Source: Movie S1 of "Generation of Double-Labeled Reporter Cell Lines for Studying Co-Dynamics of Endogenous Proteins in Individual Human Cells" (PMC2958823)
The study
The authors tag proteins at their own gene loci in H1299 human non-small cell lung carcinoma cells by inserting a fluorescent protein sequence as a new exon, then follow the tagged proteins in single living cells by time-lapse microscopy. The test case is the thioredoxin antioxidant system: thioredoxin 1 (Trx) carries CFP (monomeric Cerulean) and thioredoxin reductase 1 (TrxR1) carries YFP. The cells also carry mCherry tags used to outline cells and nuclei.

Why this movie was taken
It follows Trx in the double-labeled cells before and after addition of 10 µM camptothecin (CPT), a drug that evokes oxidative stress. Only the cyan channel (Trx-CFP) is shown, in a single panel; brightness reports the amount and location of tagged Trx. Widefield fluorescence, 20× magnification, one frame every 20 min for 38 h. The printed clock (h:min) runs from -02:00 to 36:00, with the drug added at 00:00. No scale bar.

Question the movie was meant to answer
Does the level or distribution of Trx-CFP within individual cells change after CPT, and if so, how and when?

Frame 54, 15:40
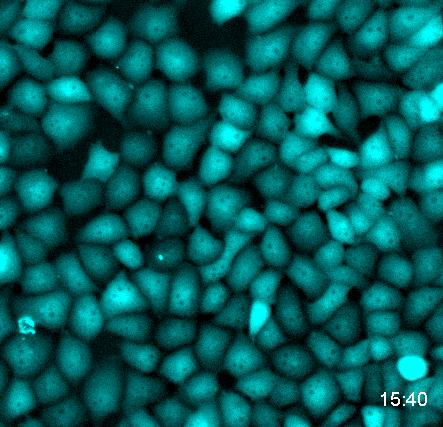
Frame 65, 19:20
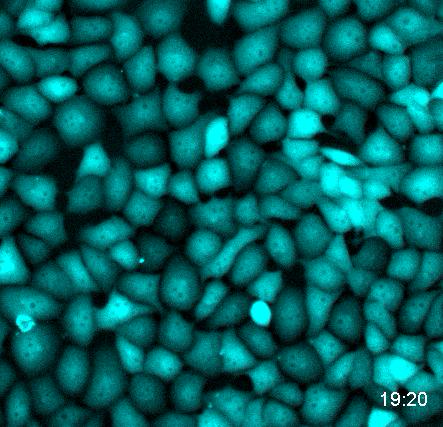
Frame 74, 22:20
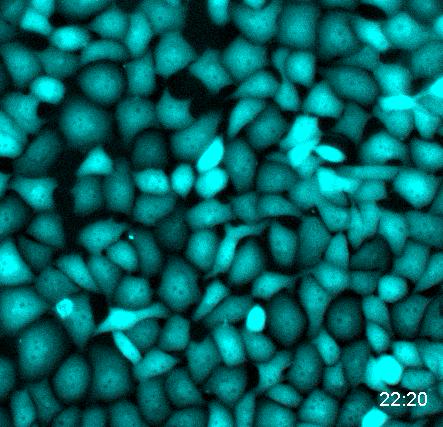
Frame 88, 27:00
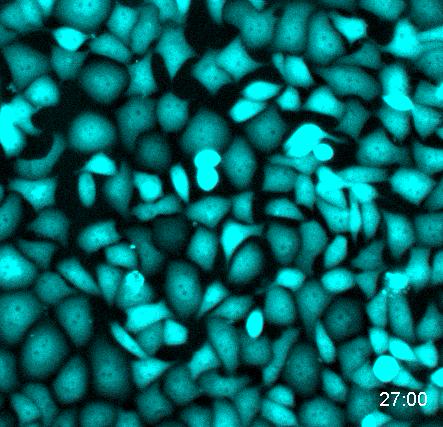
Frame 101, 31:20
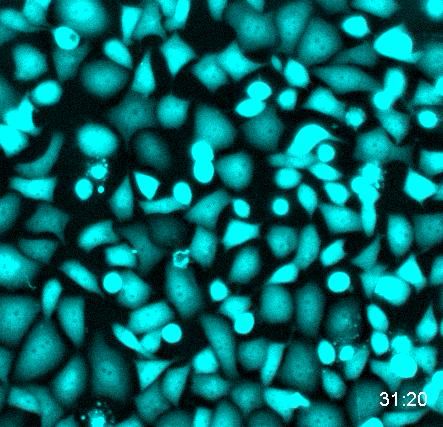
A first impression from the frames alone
Late Trx gain that starts many hours after the drug and stays balanced between nucleus and cytoplasm. My earlier measurements found Trx-CFP nearly steady until about 16:00, then up about 30% by 27:00 in 44 of 47 flat cells, while perinuclear TrxR1 stayed level. The sheets agree: flat cells in the 26:00-27:00 frames look brighter than at 15:40 without looking more compact. A thicker cell should raise both proteins over the same spot, so a real gain in tagged Trx is likely (inference). The delay argues against a direct, immediate answer to topoisomerase trapping. It fits a slow secondary stress response, growth during arrest, or slower Trx turnover.

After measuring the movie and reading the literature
Tagged thioredoxin brightens late after camptothecin
In one filmed field, 44 of 48 flat lung cancer cells became brighter for tagged thioredoxin over the nucleus between about 15 and 27 hours after camptothecin, but only part of this looks like extra protein, and the paper's own graphs already show a similar late drift.

Untested first: there is one field, no untreated movie and no raw data, so repetition, lamp drift and cause remain open.

Cells given camptothecin stop dividing, spread, then from about a day shrink and die. The question is whether flat cells gain tagged thioredoxin first. I registered the three colours, outlined nuclei in red and followed 48 flat cells. From 14-16 h to 26-27 h, cyan over the nucleus rose 31%, in 44 of 48; around it 23%, in 36 of 48. The stated figure therefore holds as brightness over a spot.

As amount it is smaller and less secure. Whole-field cyan rose 17% while yellow fell 3% and red 14%. Per-cell totals rose 15%, in 39 of 48, but only 10%, in 63 of 91, without filtering. These totals depend on the area assigned to each cell: where it shrank the gain was 6%, where it did not, 31%. Cyan and yellow gains also move together between cells (rho 0.84), so shape matters. Shape alone cannot explain why cyan outpaced yellow over 47 of 48 nuclei. TrxR1 was not level: 10% up over the nucleus, 9% down around it.

A cyan lamp drift would also lift nearly every cell in proportion, and my tests do not exclude it. The plotted mock control is flat. Autofluorescence fits the similar absolute gain in dim and bright cells, but the added light is strongest over the nucleus. One of the six dimmest cells did not rise; five did. I put a real thioredoxin gain at about 55%.

The paper partly shows it. Fig 4A has a nuclear plateau and a second rise after 15 h. Fig S3A has total Trx edging up near 20 h while TrxR1 declines, described as no significant change. Fig S2B already shows that absolute gain is independent of starting level. Fig S4A shows Trx nuclear enrichment still rising after 15 h, against the "balanced" reading. The nearest other paper reports bimodal thioredoxin under an HSP90 inhibitor in the same library, and rises 20 h after camptothecin for other proteins. A late rise is a known kind of response.

What is left is the separation of the two partners in this field: the ratio rises in 48 of 48 flat cells by territory, starting at 8-10 h because TrxR1 falls first. Yet thioredoxin up with reductase down was seen in only 23 of 48. Gene length, turnover or stress could cause it; none was tested. Untreated whole-cell totals and both messenger RNAs would decide.

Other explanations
1. Thickening/retraction only, about 15%. For: rho 0.84 between CFP and YFP gains; profile steepens toward the nucleus. Against: predicts equal gains in all colours; CFP/YFP rose in 47/48 nuclei and field CFP rose alone.
2. CFP lamp or gain drift, about 15%. For: C1 = 1.09*X + 11.8, intercept 1.3 s.e., fits a proportional change; CFP/YFP gain is narrow (log sd 0.077); it affects 48/48 rings. The noise test was uninformative. Against: flat mock curve (whether imaged in the same run was not checked), gradual onset.
3. Blue autofluorescence or drug light, about 10%. For: similar absolute gain in dim and bright cells (35, 35, 39 units), softer nucleoli. Against: added light is stronger over the nucleus than the ring; 1 of the 6 dimmest cells did not rise (72 to 66), though 5 of 6 did. The paper itself reports that absolute nuclear gain does not depend on starting level (Fig S2B).
4. YFP dimming or FRET release, about 5%: affects the ratio, not the CFP field gain; authors report under 3% bleaching.
5. General growth during arrest: not supported, mCherry and YFP field totals fall.

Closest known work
PMC2958823 (opened): same experiment; plots the late nuclear rise and the split of totals, calls totals unchanged.
PMC5341406 (opened), nearest other paper: same H1299 library, HSP90 inhibitor. Says bimodal proteins rose 20 h after CPT in some cells in the earlier Science 2008 study, and lists TXN as bimodal under HSP90 inhibition, increase correlating with death (P=8E-27). Same: late, cell-varying Trx rise. Different: drug, single tag. The Science 2008 paper was not opened, so it may already report TXN after CPT.
PMC3806802 (passages opened): CPT spares short genes, blocks long ones; 45 min, fibroblasts, no TXN in the passages found.
Left as new: only the size and timing of the Trx/TrxR1 separation in one field. Searches showed no such report in titles and openings.

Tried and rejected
Claim that the same cells gain Trx and lose TrxR1: narrowed, 23/48 only. Per-cell total as proof of content: weakened, depends on territory area. Noise-variance test of display gain: uninformative. Additive-versus-proportional regression: undecided. Spatial pattern of gain: none. Nucleolar exclusion: ambiguous. Half-rise spread as evidence against lamp drift: weak, noise not separated. Trx gain against later death: not tested.

